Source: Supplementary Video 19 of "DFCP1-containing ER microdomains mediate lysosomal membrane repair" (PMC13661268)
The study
The authors damage lysosomes in cultured human cells with the compound LLOMe, which rapidly and specifically harms lysosome membranes, and ask how cells respond. One protein they test is DFCP1, an ATPase that binds the lipid PI3P and associates with domains of the endoplasmic reticulum.

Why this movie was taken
It compares wild-type U2OS cells (left, labelled WT) with U2OS cells lacking DFCP1 (right, labelled DFCP1-KO). Both were loaded for 30 min with 75 nM LysoTracker Deep Red, a dye that collects in acidic compartments, so its signal in lysosomes depends on an intact, acidic lumen. 250 µM LLOMe is then added, as indicated in the video. Contrast is inverted: dark means more dye. Live spinning-disk imaging, one image per minute for 2 h; the printed clock runs from 0 to 120 min. Scale bar 5 µm. The exact frame of LLOMe addition is not certain from the caption.

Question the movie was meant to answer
How does LysoTracker signal in lysosomes change over time after LLOMe, and does it differ between cells with and without DFCP1?

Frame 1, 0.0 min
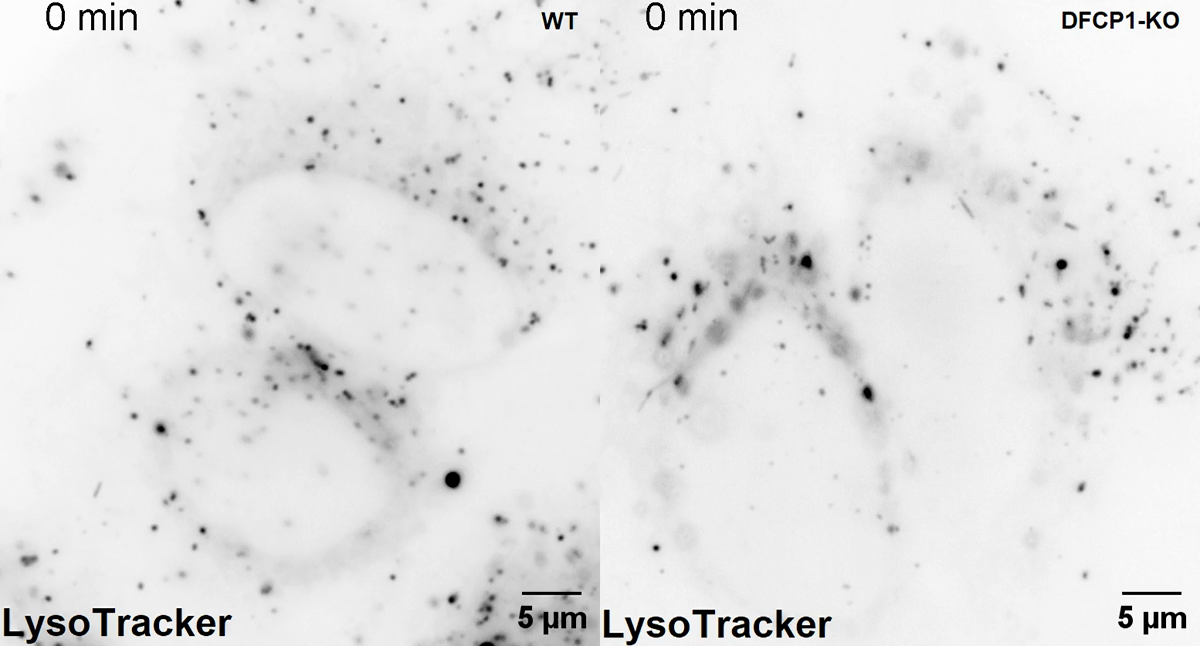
Lysosomes in these U2OS cells keep their lumen near pH 4.5–5 because the V-ATPase pumps protons in and an intact membrane holds them there. LysoTracker, a weak base, crosses membranes uncharged and becomes trapped once protonated, so its signal reports the acidity that pump and membrane maintain together. LLOMe is known from other work to be taken up and converted by lysosomal cathepsin C into membrane-disrupting polymers. Protons, and so dye, should then leak out, and any return would require resealing and re-acidification. Comparing genotypes asks whether DFCP1, which could link PI3P to ER domains, helps cells resist damage or recover.

At this point both genotypes hold acidic lysosomes: compact, strongly labelled puncta lie scattered through the cytoplasm and crowd beside the dye-poor nuclei, so loss of DFCP1 does not abolish acidification. Puncta vary in size and intensity, as expected for a mixed population of late endosomes and lysosomes. A few are elongated, either tubules or organelles moving during exposure. The knockout cells also carry larger, weakly labelled bodies along the nuclear edge, possibly swollen, less acidic compartments or lysosomes out of focus. With so few cells, I would not call that a knockout effect. Nothing yet indicates widespread leakage, so this serves as the apparent baseline.

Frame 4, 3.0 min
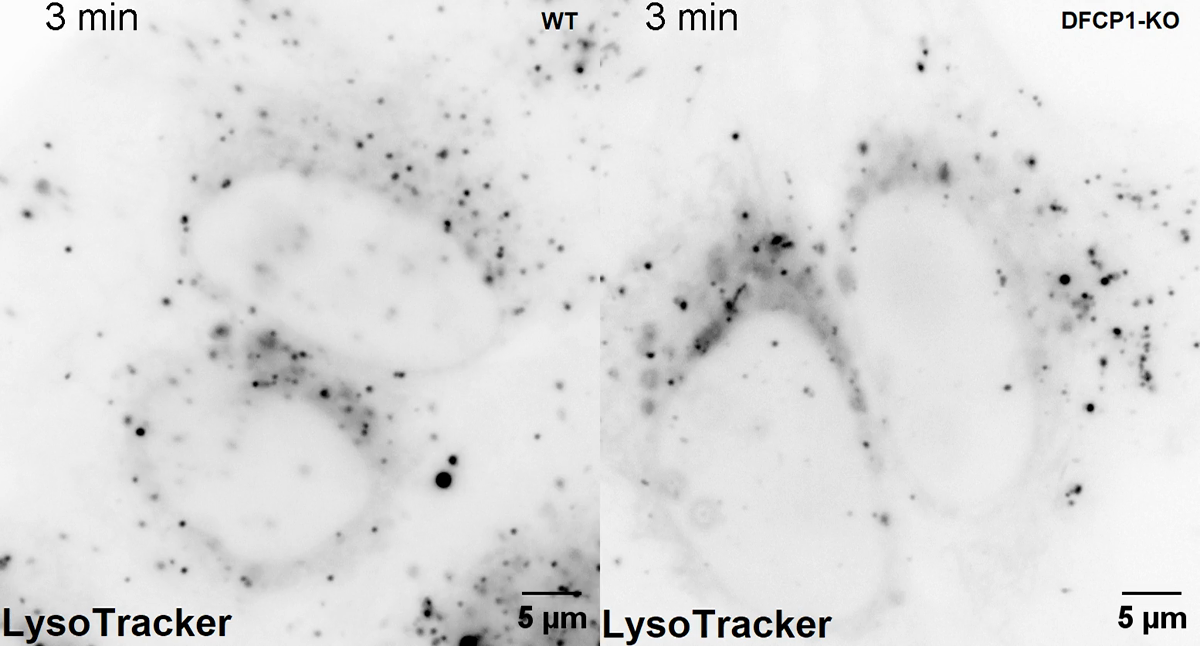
Lysosomes in both genotypes still hold their acid: strongly labelled puncta remain abundant through 3 min, so there has been no widespread loss of the proton gradient. They are also being transported, since most small puncta change position from one minute to the next. A large, intensely labelled body in the wild-type field shifts by a few micrometres and stays acidic.

The subtler change is around the nuclei. From about 2 min, the perinuclear cytoplasm carries more diffuse label, most clearly in the knockout cells, where the nuclei now stand out as paler areas. Many puncta there also look rounder than the short rods seen at first, although a tubule-like structure persists beside one nucleus. Dye escaping from a few leaky lysosomes and binding other membranes could produce this haze, but so could a small focus shift or lysosomes clustering out of plane. No LLOMe label has appeared, so I would not yet call it damage or a DFCP1 effect.

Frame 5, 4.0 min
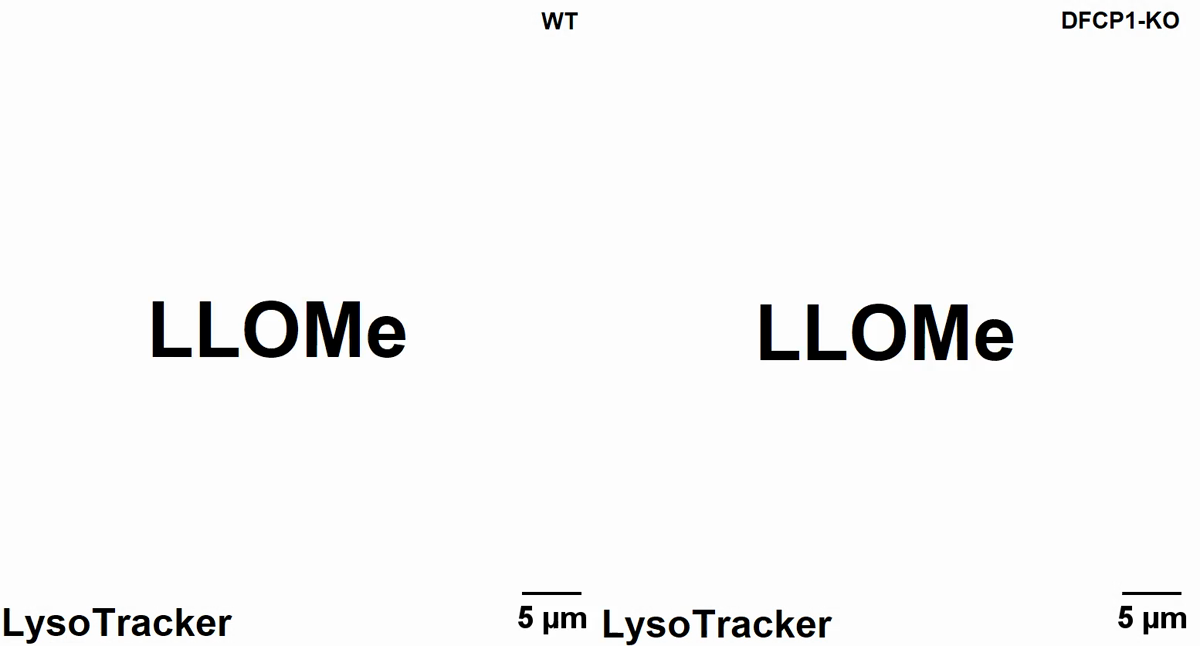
Both genotypes are now being exposed to LLOMe: a marker card without a clock, inserted after the 3 min image, replaces the cells, so this frame says nothing about lysosomal acidity, and the blank field is not dye loss. It does place the 0–3 min frames before treatment, assuming the card marks the actual addition. The perinuclear haze and rounder puncta I noted in the knockout cells therefore came before the drug, and LLOMe leakage is no longer a likely explanation for them; focus drift, continued dye redistribution or ordinary lysosome movement are better guesses.

In other work, LLOMe must reach the lysosome lumen and be processed by cathepsin C before membranes fail, which usually takes only minutes. If that holds here, proton leak should dim the puncta soon after imaging resumes. How far each genotype dims would reflect damage and early resistance, and any return of dye would reflect resealing and re-acidification. Adding the drug can also disturb focus, so a change in the first frame needs confirming in later ones.

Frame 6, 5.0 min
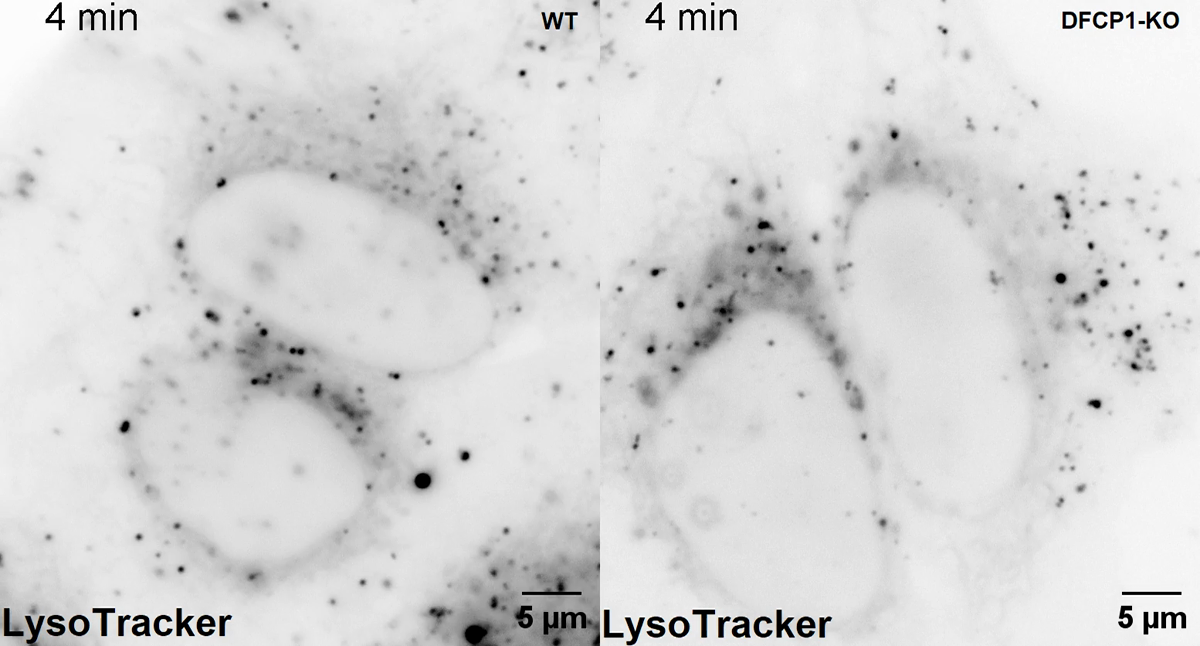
Wild-type lysosomes have probably begun to lose dye by this first image after the LLOMe card, printed as 4 min and so a minute or less into exposure. Intensely labelled wild-type puncta are about a quarter fewer than at 3 min, whereas the knockout's number hardly changes. So fast a leak is plausible, since in fibroblasts LysoTracker fluorescence fell within a minute of LLOMe (PMC7224388). Diffuse label also steps up in both genotypes, continuing the rise that began before the drug, so haze or focus could account for part of the wild-type drop.

Most lysosomes still hold their proton gradient. Compact, strongly labelled puncta persist around the nuclei and out in the cytoplasm, and the large acidic body beside the wild-type nuclei is undiminished.

The knockout cells keep their perinuclear haze and larger, weakly labelled bodies along the nuclear edge. Similar features preceded the drug, so they are not good evidence of LLOMe damage. One image is too little to call either genotype more sensitive.

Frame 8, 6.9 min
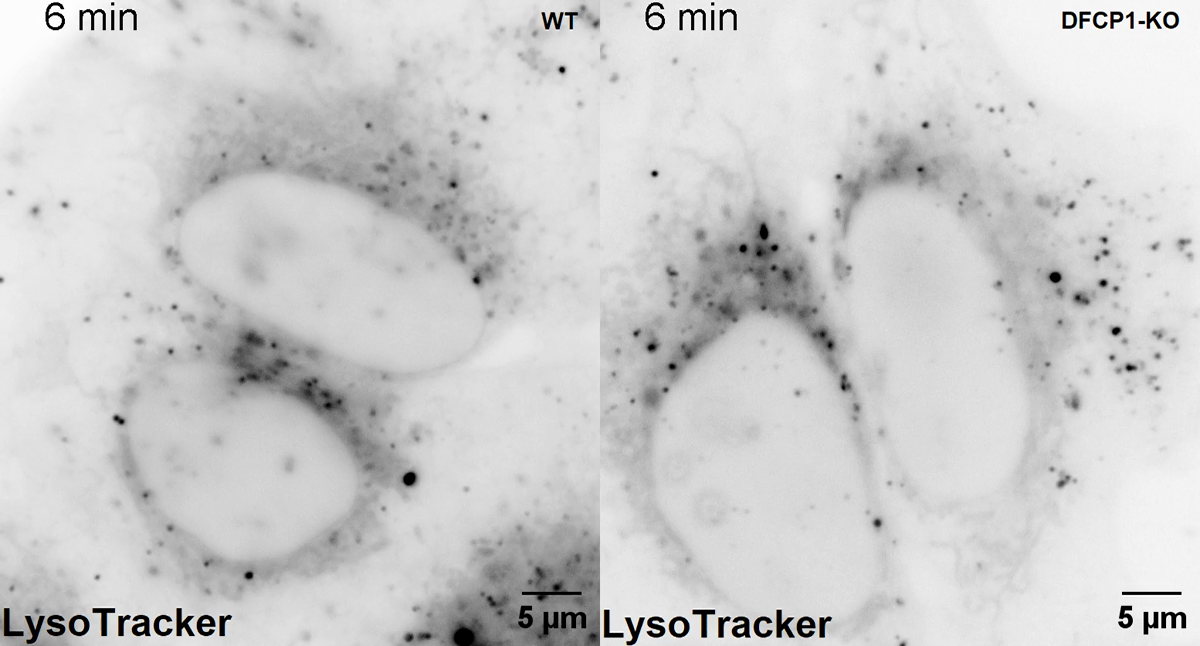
Lysosomal leakage is now unmistakable, two to three minutes into LLOMe. In the wild-type cells, many small puncta between the nuclei and out in the cytoplasm fade stepwise at 5 and 6 min on the clock, leaving less than half as many intense ones as at 3 min, while diffuse label rises in the cytoplasm and even the nuclei. Fading puncta against a rising background fit dye escaping from leaky lumens better than bleaching, though that background was already climbing before the drug and focus could contribute. Faint threads now showing around the nuclei may be other membranes, perhaps mitochondria, binding freed dye.

The damage is uneven. The large wild-type body keeps an intense core, but its strongly labelled area shrinks by about a third between 5 and 6 min, so it too is probably leaking. Scattered small puncta remain strong; they may have processed less LLOMe, or hold enough acid and dye to mask a partial leak.

The knockout cells also gain diffuse label but lose only about a fifth of their intense puncta, keeping many in the peripheral group. So far they look no more sensitive than wild type; with so few cells, the slower loss could simply be variation.

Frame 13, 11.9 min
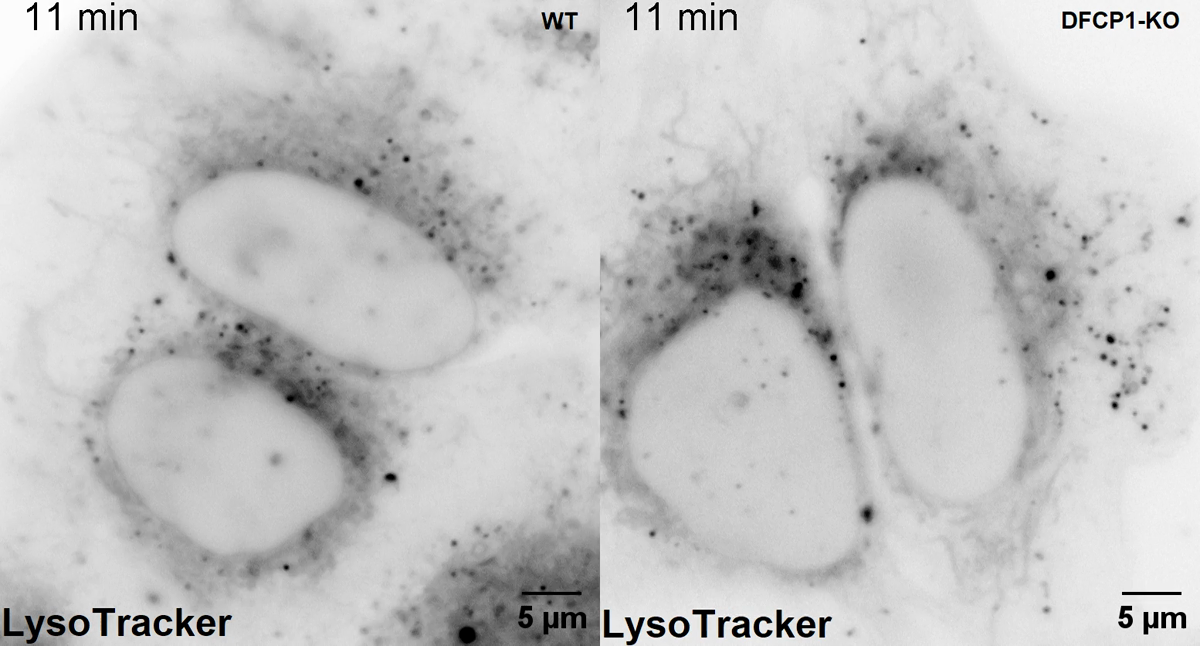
Lysosomal leakage continues in both genotypes but stays partial. The large wild-type body beside the lower nucleus keeps shrinking, to about a third of its pre-drug area by 7–8 min on the clock, and then stays small, so it probably lost much of its acid and dye, though part may have left the focal plane. Wild-type cells keep only about a third of their intense puncta, a level reached by 7–8 min; a few stand out beside the upper nucleus at 10–11 min, too few to separate refilling from lysosomes moving in.

The knockout cells follow more slowly and still keep about two-thirds of theirs, so they remain less affected than wild type. Their puncta become smaller, including those in the still-labelled peripheral group, while diffuse perinuclear label rises and branching threads sharpen, consistent with freed dye binding mitochondria or ER. The left knockout nucleus also shortens and broadens, so cell shape or focus may add to that haze. Some remaining puncta gather tightly against its edge. Neither genotype shows convincing recovery.

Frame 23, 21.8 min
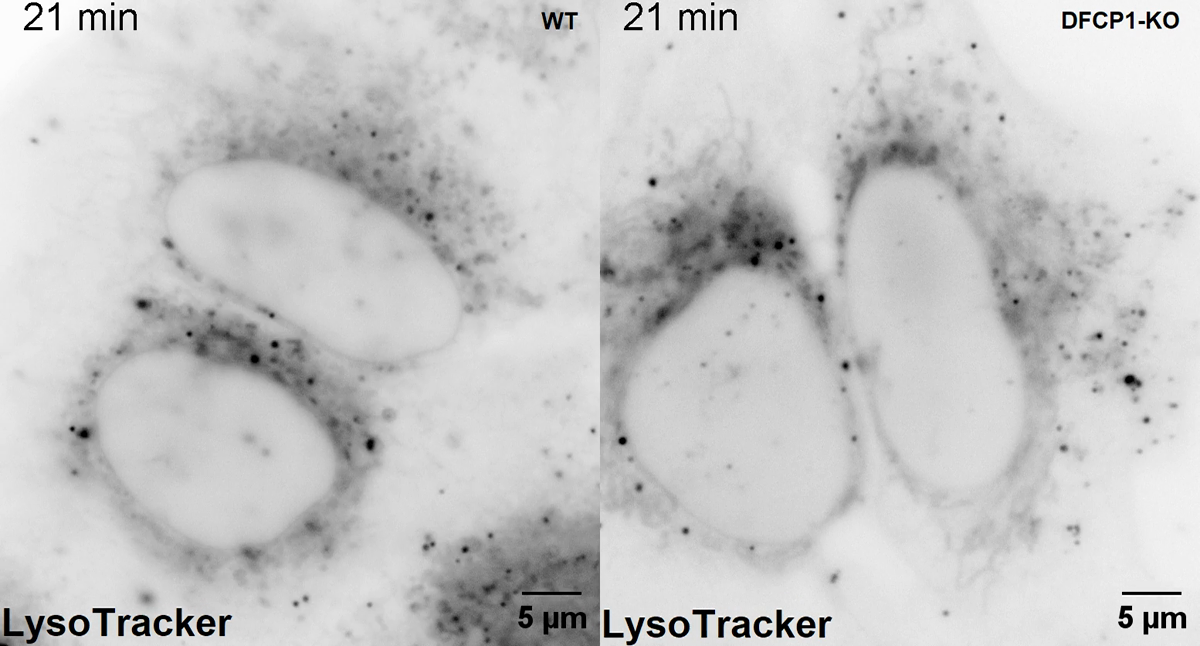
The fast phase of leakage has given way to a partial, uneven plateau in wild type, where most lysosomes stay weakly labelled and a minority hold acid, while the knockout still loses intense puncta slowly. In the wild-type upper cell, perinuclear puncta become fewer and fainter. The lower cell instead shows several rounder, more intense puncta around its nucleus by 21 min on the clock. These could be the first resealed, re-acidified lysosomes, but they fluctuate from minute to minute, and clustering or movement into focus would look similar.

In the knockout cells, the peripheral group thins to fewer strongly labelled puncta, one of them larger, perhaps through clustering or fusion. A single intense lysosome travels along the edge of the left nucleus from one side to the other, staying acidic, so some lysosomes without DFCP1 remain both sealed and transportable well into the treatment.

Perinuclear haze and threads persist in the knockout, only slightly below their peak, so freed dye has not been broadly recaptured. Neither genotype shows clear population-wide recovery, and the knockout's early advantage is shrinking.

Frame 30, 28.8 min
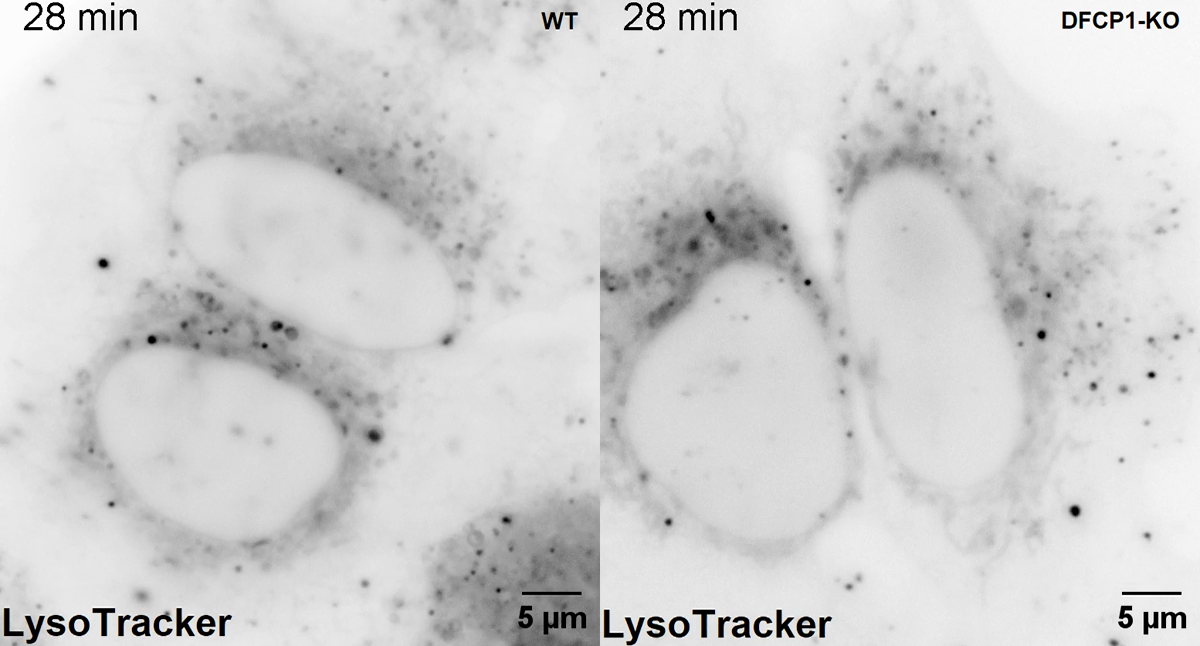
Lysosomes in both genotypes are mostly depleted of dye, a minority stay acidic, and there is no broad re-acidification. The knockout goes on losing intense puncta, so it now keeps little more of its starting number than wild type does. The rounder, intense puncta I raised as possible early recovery around the lower wild-type nucleus do not accumulate, which weakens that reading. One instead appears to travel along the nuclear edge while keeping its dye. Another probably moves outward from the cell's tip, blurs, then looks intense again at 28 min, so that jump is better explained by focus than by refilling.

Several weakly labelled wild-type vesicles now look rounded with paler centres, perhaps swollen lysosomes with dye mainly at their rim; osmotic swelling after damage is a guess.

In the knockout cells, the large intense peripheral body moves several micrometres along the cell and stays acidic, so transport continues without DFCP1. Diffuse label is thinning in both genotypes without a matching gain in puncta, so bleaching or washout is likelier than recapture. Some haze and less distinct threads remain in the knockout. Neither genotype has pulled ahead.

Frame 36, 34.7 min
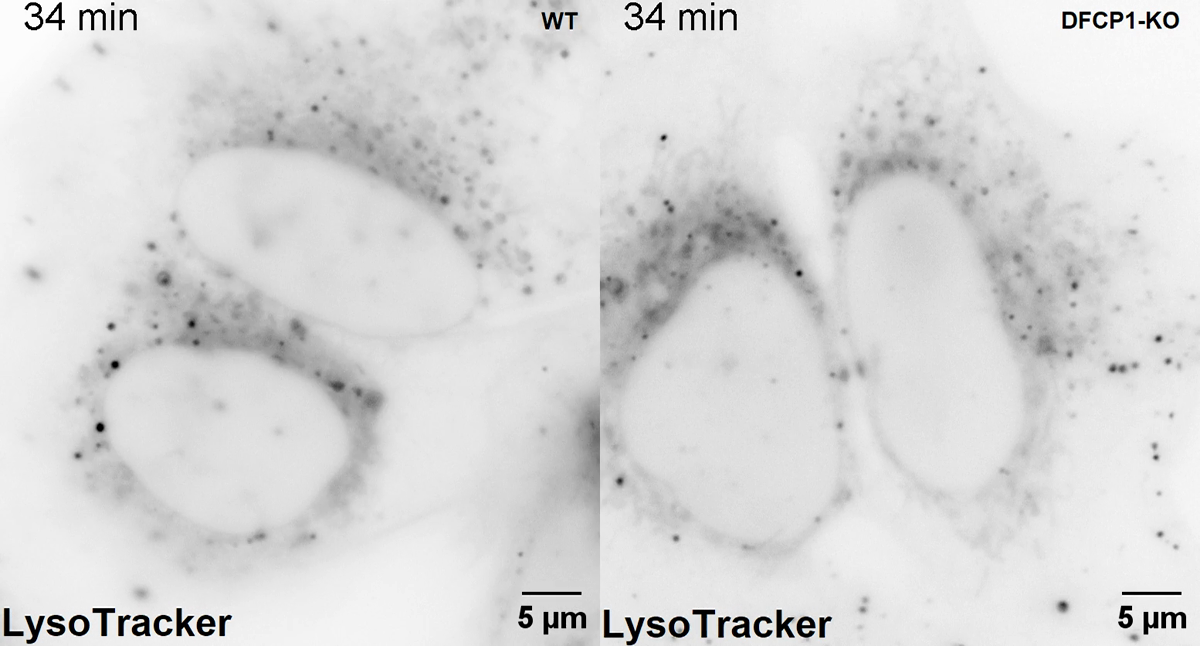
Lysosomes remain in a dynamic, mixed state, with individual organelles apparently losing or keeping their acid while the population shows no clear recovery. In the lower wild-type cell, a pair of strongly labelled vesicles between the nuclei fades gradually, and the large body at the cell's tip stays intense until 32 min on the clock, then pales by 34. Nearby puncta sharpen as it fades, so a field-wide focus shift is unlikely; late leakage is plausible, but so is movement out of plane. Intense puncta along this cell's opposite edge, and more distinct ones in the upper cell, hint at re-acidification, though transport could also bring them into view.

A neighbouring wild-type cell withdraws abruptly between 30 and 31 min, probably by retracting or migrating, so its disappearing lysosomes are not evidence of leakage.

In the knockout, the large peripheral body moves farther along the cell and weakens only late, perhaps through defocus, while perinuclear haze persists. Neither genotype shows a secure advantage.

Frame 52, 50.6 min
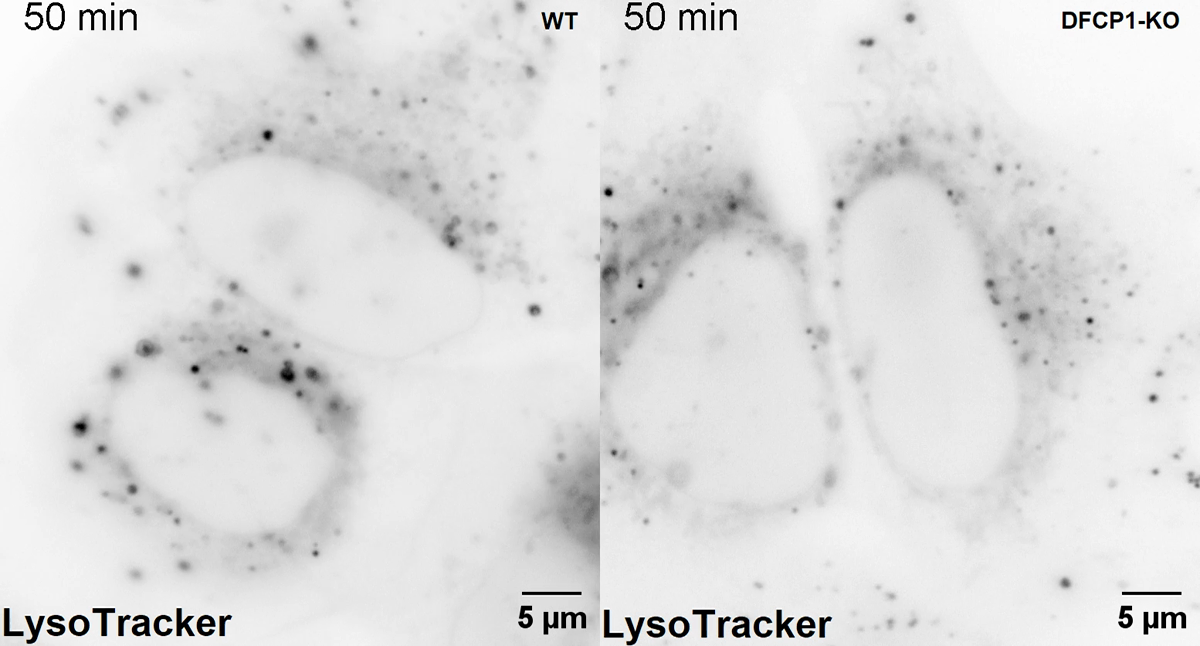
Some wild-type lysosomes now appear to be re-acidifying, but into fewer, larger compartments rather than back to the many small puncta seen before LLOMe. In the lower cell, a pale body between the nuclei gains dye stepwise from 34 to about 41 min on the clock, then pales again by 44 min, so its refilling does not last, or it turns or leaves the focal plane. A neighbouring body against the nuclear edge meanwhile gains dye from about 42 to 46 min and stays intense through 50 min. That sustained rise fits a resealed membrane letting the V-ATPase rebuild the gradient better than minute-to-minute focus flicker does, though slow movement into focus remains possible. Several bodies are lumpy with paler patches, probably clustered or fused lysosomes, or ones with internal membranes. A strongly labelled lysosome also persists above the upper nucleus from about 42 min.

The lower wild-type nucleus becomes smaller in section and puncta appear over it, so changing cell shape or focus contributes.

Knockout cells keep mostly small puncta, some more distinct beside the right nucleus as the perinuclear haze thins. Dye recapture, bleaching or washout could explain that. Large refilled bodies are less evident there, a tentative wild-type lead.

